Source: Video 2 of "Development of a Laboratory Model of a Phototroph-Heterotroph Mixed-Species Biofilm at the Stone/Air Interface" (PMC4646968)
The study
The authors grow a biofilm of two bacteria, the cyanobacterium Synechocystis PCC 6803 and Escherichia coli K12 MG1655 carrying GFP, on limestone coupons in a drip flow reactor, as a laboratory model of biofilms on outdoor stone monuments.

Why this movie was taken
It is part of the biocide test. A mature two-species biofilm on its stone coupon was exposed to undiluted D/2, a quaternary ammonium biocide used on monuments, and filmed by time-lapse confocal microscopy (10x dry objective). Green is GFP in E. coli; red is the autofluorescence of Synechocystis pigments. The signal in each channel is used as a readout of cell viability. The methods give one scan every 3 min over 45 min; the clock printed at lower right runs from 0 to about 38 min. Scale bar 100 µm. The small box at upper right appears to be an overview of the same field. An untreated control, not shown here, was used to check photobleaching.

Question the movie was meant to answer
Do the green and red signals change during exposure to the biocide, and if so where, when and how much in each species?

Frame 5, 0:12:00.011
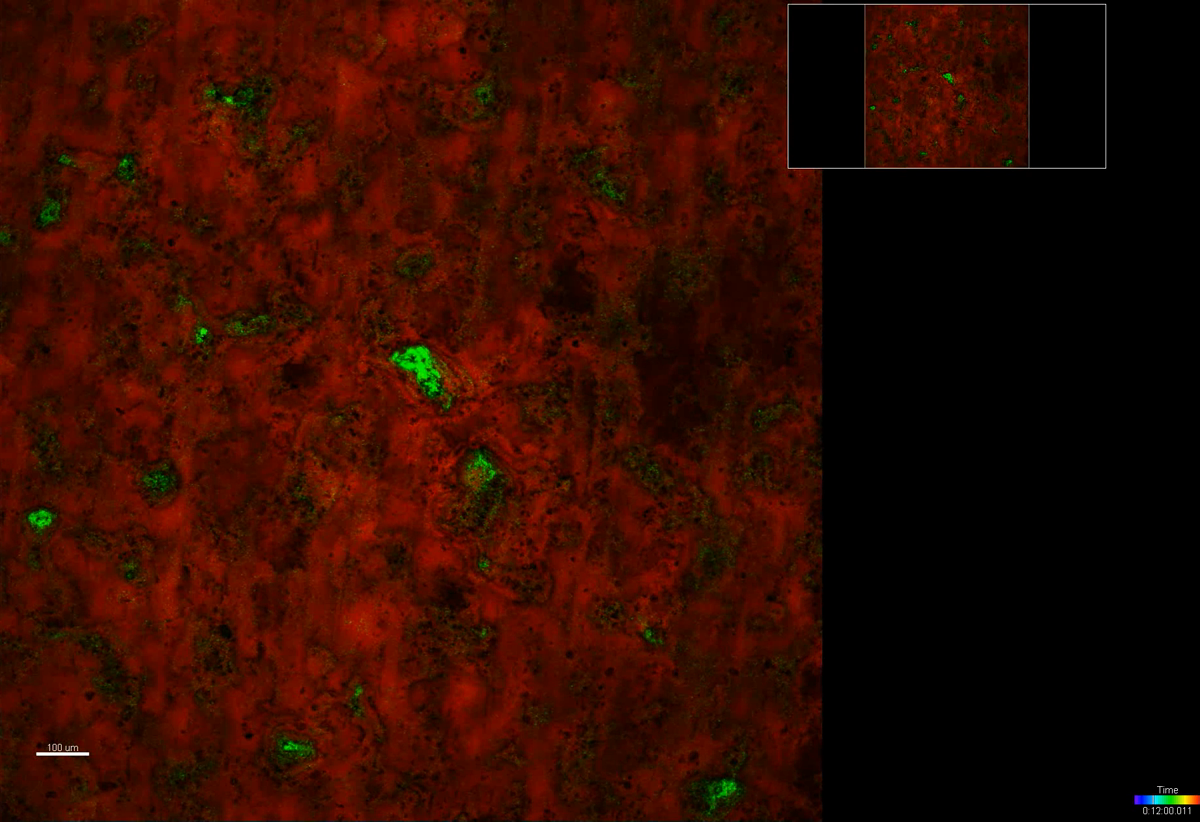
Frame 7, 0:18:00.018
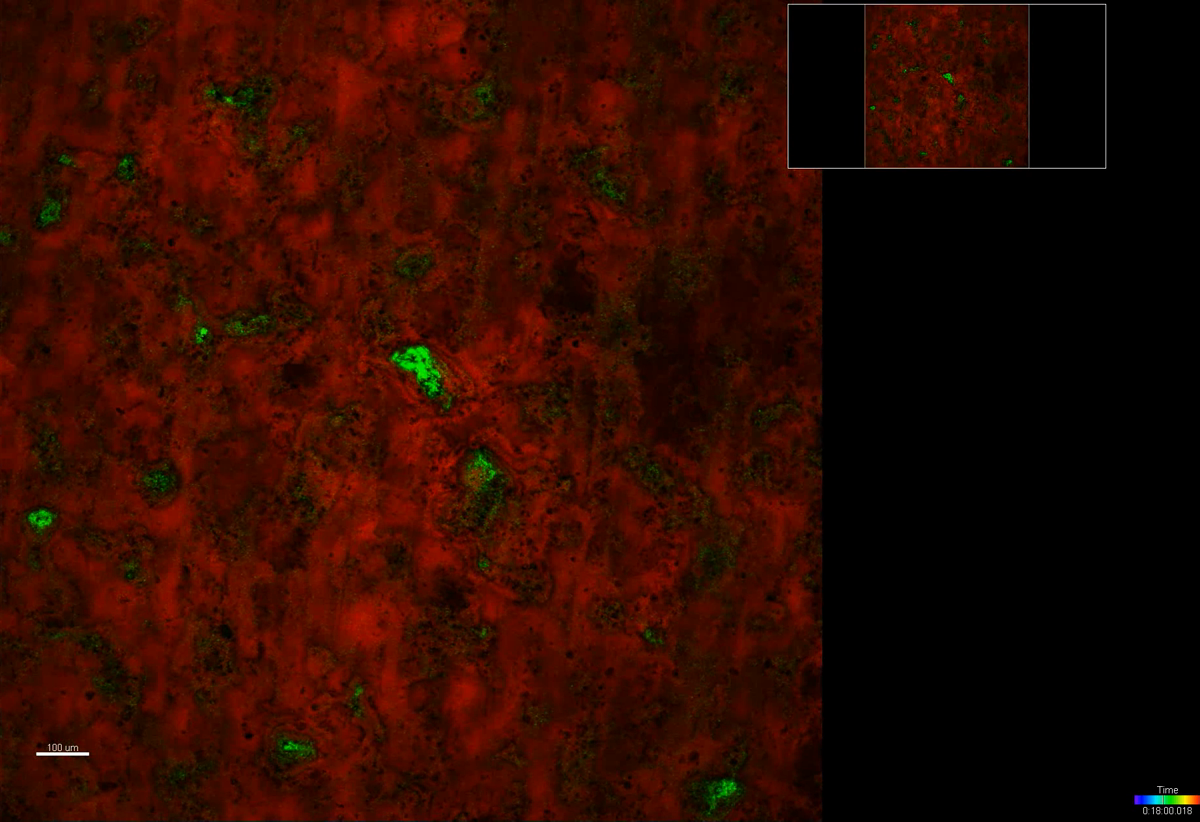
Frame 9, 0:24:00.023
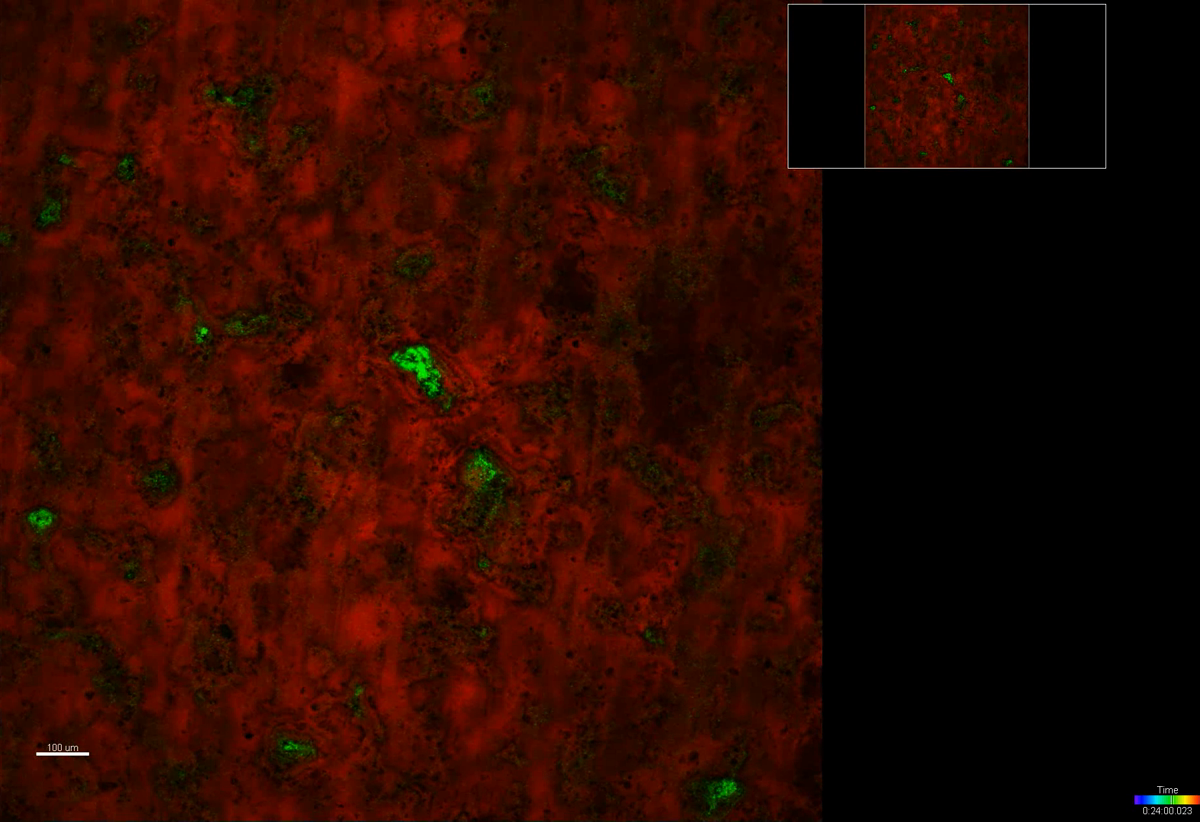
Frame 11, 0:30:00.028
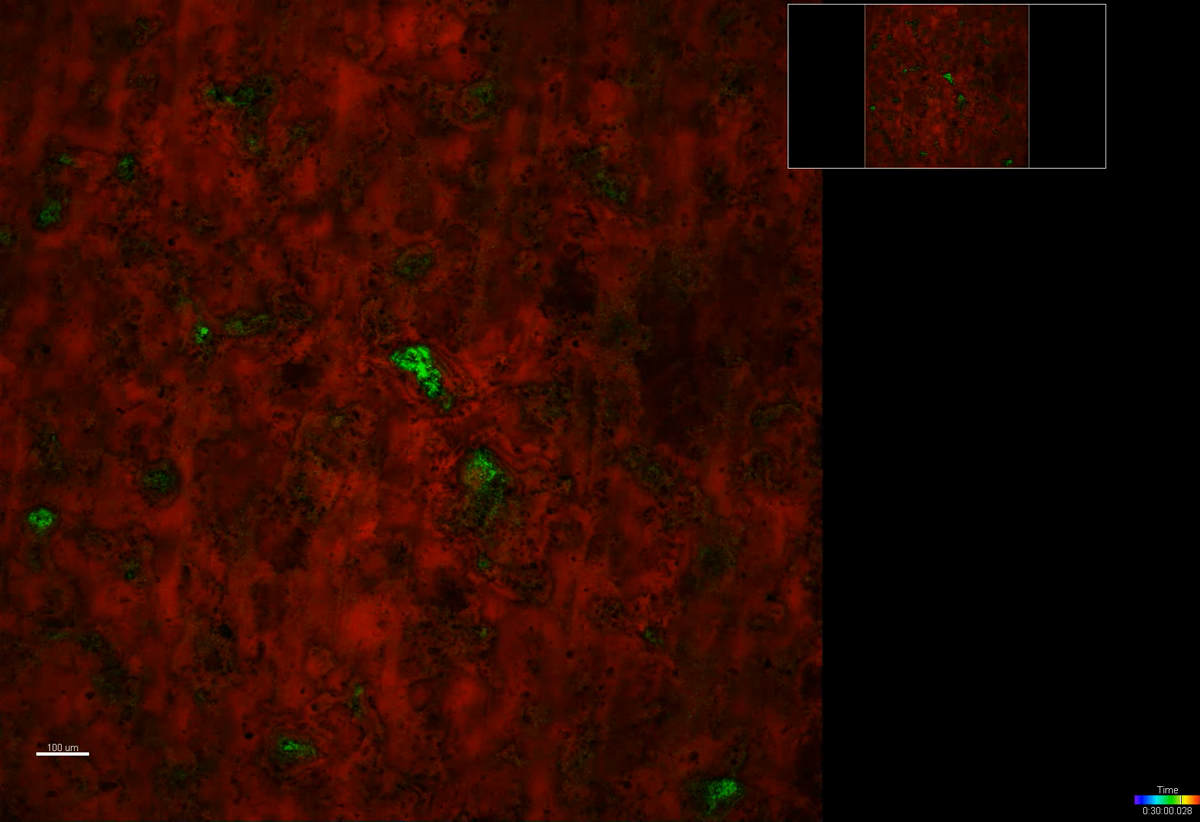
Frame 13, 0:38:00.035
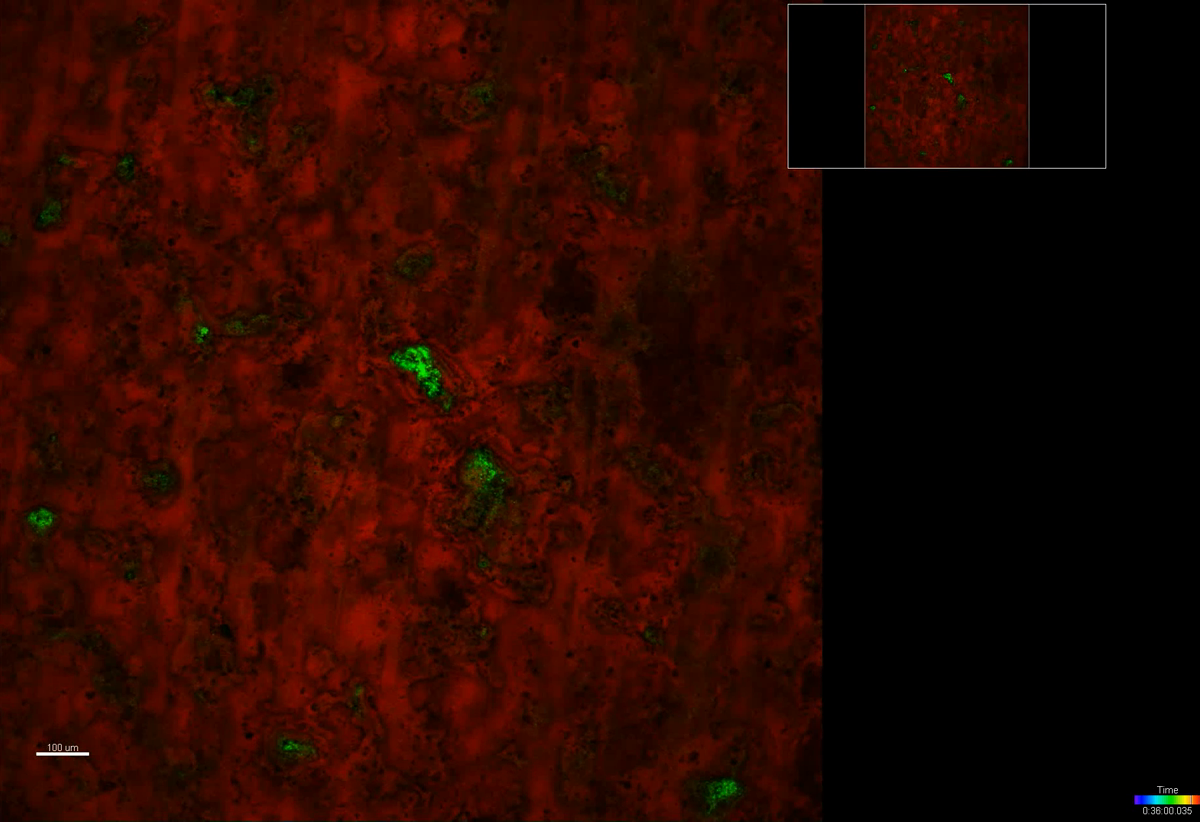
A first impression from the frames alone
Delayed second phase of GFP loss in clusters, between 21 and 27 min. After a slower spell, most clusters fade faster over two scans and then level off, while Synechocystis falls only a few per cent and the central cluster's neighbour barely changes. Constant bleaching gives no such second step. Inference: biocide may fill up binding sites and then break through, or membranes damaged earlier may fail together. Near-synchrony across clusters of different size is odd for pure diffusion, which should delay large clusters more, so a shared trigger or a small focus change is worth considering.

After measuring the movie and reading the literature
Late fluorescence dip is field-wide, in both species
In the one treated run, E. coli clusters do lose fluorescence faster between 21 and 27 minutes of biocide exposure (24 of 25 clusters), but the green around them and the cyanobacterial red signal dip at the same scans, and in the paper's own graph the two colours dip by about the same percentage, so a field-wide cause is likelier than biocide breaking into clusters.

The decisive tests, a replicate, raw stacks and the untreated control as a movie, cannot be run; everything here rests on one treated field.

The first reader saw E. coli clusters fade in a late second phase at 21-27 min. The phase is there: median loss per scan rises from 4-6 % to 12.8 % for two scans and returns to 3.5 %, in 24 of 25 clusters. It does not scale with cluster size, and one neighbouring cluster is largely spared.

It is not a property of the clusters alone. Green around them takes the same step in 23 of 25 surroundings and red in 17 of 25. The paper's own plot, free of movie export, is more telling: over 21-27 min green falls 8.8 % and red about 8.1 %, both stop at 30 min, and from 12 min onward both fall by the same factor, to 0.83 and 0.82. E. coli GFP and cyanobacterial pigment would hardly keep such step by independent killing; a shared cause is the simpler inference.

Some measurements pull the other way. In the movie green drops about twice as much as red, 23 of 25 clusters lose more than their surroundings, 8 of 25 red surroundings show no step, and cluster loss follows local green but not local red. A pure gain change does not fit these. Yet the clusters' excess is itself stepped in only 17 of 25, and in 24 of 53 and 4 of 9 at other thresholds, so a cluster-specific burst is weakly supported. Movie intensities are also distorted: red loses 13 % at the first scan against about 65 % in Fig 5b, and the central cluster is clipped at the display ceiling, which exaggerates its late onset.

Simple artefacts fail. A blur strong enough to mimic the loss would cut sharpness by a third or more, and sharpness is unchanged; drift is negligible. Export cannot make a step that the paper plots, although it probably made the 33-36 min drop, which the paper does not plot. Control curves are flat and the control panels look stable, which argues against routine bleaching or drift but not a one-off event.

What moved the field is untested: liquid film, sample height, illumination, or biocide arriving everywhere at once. Bleed-through of red-cell haze into green could also tie the channels together. The reader's fallback, a shared trigger, is supported; breakthrough and collective membrane failure are not. The paper draws the dip without comment. The nearest other paper opened, PMC3433435, reports patchy fluorescence loss under peracetic acid, not this. Only the per-cluster breakdown is new, so interest is low.

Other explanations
Biocide breakthrough after binding sites fill, or synchronous failure of damaged membranes, in E. coli clusters (about 15 %). For: 23 of 25 clusters lose more than their surroundings; flat control. Against: equal green and red steps in Fig 5b; the excess over surroundings is stepped in only 17 of 25, 24 of 53 and 4 of 9; no size dependence (which counts against slow diffusion, not against a simultaneous trigger). Dose and dye tests cannot be run.
Simple defocus (about 5 %). Blurring frame 8 enough to cost clusters 12.5-17.5 % cuts sharpness to 0.66-0.58; by frame 10 they have lost 23 % at sharpness 1.03. Drift per scan is at most about 0.1 px. A z-change that keeps texture is not excluded and belongs to the field-wide class.
Movie export alone (about 5 %). Against: the step is in Fig 5b. It probably explains 12>13, and the ceiling part of the central cluster's late onset.
Photobleaching (under 5 %). The paper's control loses less than 5 %, smoothly.

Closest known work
PMC4646968 (opened; source): apparently the same run; Fig 5b plots the dip as a field mean, without comment. Left as new: only the per-cluster breakdown, and the remark that both channels dip alike.
PMC3433435 (opened, passages; nearest other paper): time-lapse confocal fluorescence loss in Bacillus subtilis biofilms under peracetic acid, patchy, with protected areas, fitted as log-linear plus tail. Same: loss of fluorescence as readout, uneven protection. Different: dye leakage, oxidising biocide, 15 s scans; no late synchronous step in the passages read.
PMC7700140 (opened, passages): time-lapse of disinfectants on biofilms with DNA probes; a method relative, no such step in the passages read.
PMC5727120 (not opened; abstract only): biocide effect depends on E. coli surface coverage.

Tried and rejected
Rejected: drift; simple blur (with a synthetic blur that the measure detects); duplicate frames; export alone. Not found: dependence of the step on area or early loss. Mixed: share of the loss falling in the first scan is unrelated to area at two thresholds (rho 0.00, -0.05) but related at the lowest (rho -0.33, p 0.017), so strict synchrony is not fully established. In other phases larger clusters did lose less (early rho 0.52, late 0.75). Affine match of movie green to Fig 5b failed in early frames (residual up to 0.09), so movie percentages were not converted. Video 1 shows both signals falling and recovering together on drying and rewetting: non-biocide conditions can move both channels in this set-up, but it does not test this step. Recalled papers on biocide dynamics in Pseudomonas and Staphylococcus biofilms did not come up in the searches and were not read.

